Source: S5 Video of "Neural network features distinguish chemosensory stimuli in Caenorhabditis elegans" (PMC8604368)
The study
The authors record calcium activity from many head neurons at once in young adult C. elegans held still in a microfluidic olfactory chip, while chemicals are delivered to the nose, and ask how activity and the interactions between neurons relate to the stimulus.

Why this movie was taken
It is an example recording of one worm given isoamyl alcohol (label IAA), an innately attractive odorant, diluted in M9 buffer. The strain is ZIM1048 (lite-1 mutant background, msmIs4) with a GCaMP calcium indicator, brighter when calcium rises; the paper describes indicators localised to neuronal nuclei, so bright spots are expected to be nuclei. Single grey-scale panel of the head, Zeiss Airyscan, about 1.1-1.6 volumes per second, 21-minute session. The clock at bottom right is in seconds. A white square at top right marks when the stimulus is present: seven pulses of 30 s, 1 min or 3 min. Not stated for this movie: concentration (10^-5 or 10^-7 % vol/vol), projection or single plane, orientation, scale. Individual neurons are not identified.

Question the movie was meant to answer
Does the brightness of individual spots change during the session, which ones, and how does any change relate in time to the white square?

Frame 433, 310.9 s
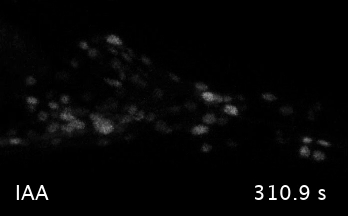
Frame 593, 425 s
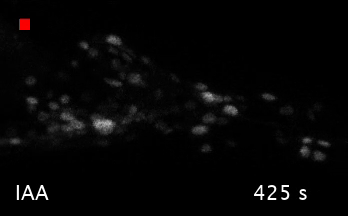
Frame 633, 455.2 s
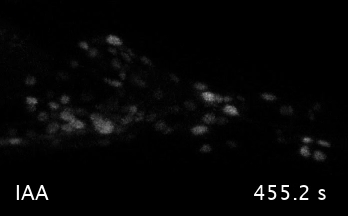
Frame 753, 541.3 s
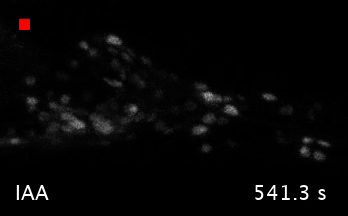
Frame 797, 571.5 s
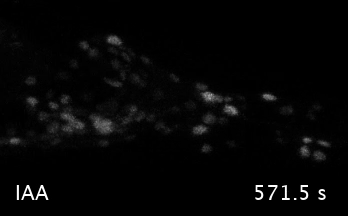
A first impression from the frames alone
A second odour-off neuron that is recruited mainly after long exposure. Seen: this nucleus rises two- to threefold at 244-257 s and about doubles at 1083-1103 s, after the two 3-min pulses, and does little after 30-s and 1-min pulses. The other off cell at the brightest cluster's edge rises after six of seven removals. Established: AWC rebound grows with longer odour exposure. Inference: this could be the contralateral AWC with a higher threshold, or a downstream interneuron that thresholds the AWC rebound, so exposure duration would be encoded by which cells fire. Both rises came while the co-active group was firing, so a joint requirement for network state and odour removal is also possible.

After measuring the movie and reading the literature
Nerve cell rebounds strongly after long odour exposure
In one worm, one dim nerve cell brightened two- to threefold after both three-minute pulses of isoamyl alcohol and only slightly after all five shorter ones, which fits, but does not prove, the already known growth of the worm's odour-removal response with exposure time.

What could not be tested comes first: the cell is unidentified, there is no second isoamyl alcohol worm or buffer-only movie, pulse lengths were not randomised, and the panel that plots this worm's traces (S7 Ei) could not be opened.

The observation holds. One dim nucleus brightens after 2 of 2 three-minute pulses and only slightly after 5 of 5 shorter ones. Averaged over about 20 s it doubles both times; at peak it is near threefold. Both rises are more than three times the largest value at control times, the image is stable to 0.2 px, and the rises survive regression on neighbours: 14.8 and 15.0 against 1.6-4.3. It is about half-maximal in the first frame after removal, peaks at 4-7 s and decays over 7-10 s.

The interpretation is less secure. Small rises follow all five short pulses, but only two pass the 99% control level; dimming during odour is in the expected direction seven times of seven but never outside the control range. So a graded rebound and a threshold cannot be told apart. The cell also brightened to about 24 near 360 s with no removal.

Network state was high before both long removals and one short one, at 841 s. The cell rose strongly in two of those three and none of the other four. State alone fails at 841 s and does not correlate with the cell otherwise (r 0.05), but long pulse plus active state remains possible. A simple threshold on the other off cell also fits poorly at 841 s, though overlap correction there is weak.

Across the other movies, the pattern is clear in one of four: two cells in the 2-nonanone worm. Of ten off traces, picked by a search, six have both long responses above every short one, two by at least twofold, and four go against it. Length dependence is therefore not general to off cells.

The biology is established: AWC rebounds on odour removal, more strongly after longer exposure over 1-5 min, and isoamyl alcohol removal excites both AWC cells. The source paper mentions offset-locked responses but, in the passages found, does not relate them to pulse length; S10 averages the seven pulses, while S7A plots a similar pattern for 2-nonanone without comment.

My reading is an AWC-like off cell with a known length-dependent rebound, at even odds for AWC itself. Different length tuning in two off cells of one animal is the only possible novelty, and rests on one worm.

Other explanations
Likelihoods sum to 1 with AWC 0.5.
1) Another off sensory cell, 0.2. AWB is less likely: reported off response at high (1%) but on response at low (0.01%) IAA.
2) Downstream neuron, 0.18. A simple threshold on the other off cell fits poorly: that cell's corrected rise is 31 at both 841 and 1082 s, yet X rose 3.8 and 16.2. The correction is weak (coefficient 0.03) and NMF mixed the cells, and an unseen input remains possible.
3) Network state, 0.08, nearly all of it as 'long pulse plus active state'. State was high before 3 of 7 removals (242, 841, 1082 s); X rose strongly in 2 of those 3 and in 0 of 4 others, so state is confounded with length except at 841 s. State alone is contradicted by 841 s and by no correlation outside removals (r 0.05; 14.7 versus 14.6). In 2-nonanone a crude principal-component state measure showed no common state at the two long removals.
4) Order or cumulative dose, 0.02: the long pulses are first and last; gaps before them match those of some short pulses.
5) Spill-over, drift, compression, 0.02: separate footprint, no drift, survives neighbour regression. A flow or pressure effect lacks a control; unequal response to identical switches speaks against it.

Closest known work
Nearest, PMC3426523 (opened in passages): AWC model fitted to Chalasani et al. 2007 (original not openable); the removal peak grows with 1-5 min exposure. Same: sign, timing, length dependence. Differs: model of one cell type, no comparison of two off cells.
PMC8600271 (opened in passages): IAA removal currents in AWC-ON and AWC-OFF; no duration series in the passages read.
PMC4935464 (opened in passages): AWC-ON overshoot after butanone removal, shifted by conditioning.
PMC2780698 (opened in passages): long-term AWC adaptation, no removal-duration data found.
Search result only, not opened: PMC5441874, PMC6054637, PMC12324235.
Left as possibly new: two off cells in one animal with different length tuning, shown weakly in 1 worm.

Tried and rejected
Drift, saturation, background change, spill-over: rejected. State alone: not supported; state plus long pulse: not excluded. All-or-none recruitment: undecided, since short rises are 5 of 5 positive but only 2 of 5 pass the 99% null. Clean separation of the other off cell: NMF mixed cells, regression weak. S7 panel E: not reachable. My earlier wording that the second rise was more than doubling is corrected: mean 2.1x, peak 2.7x.

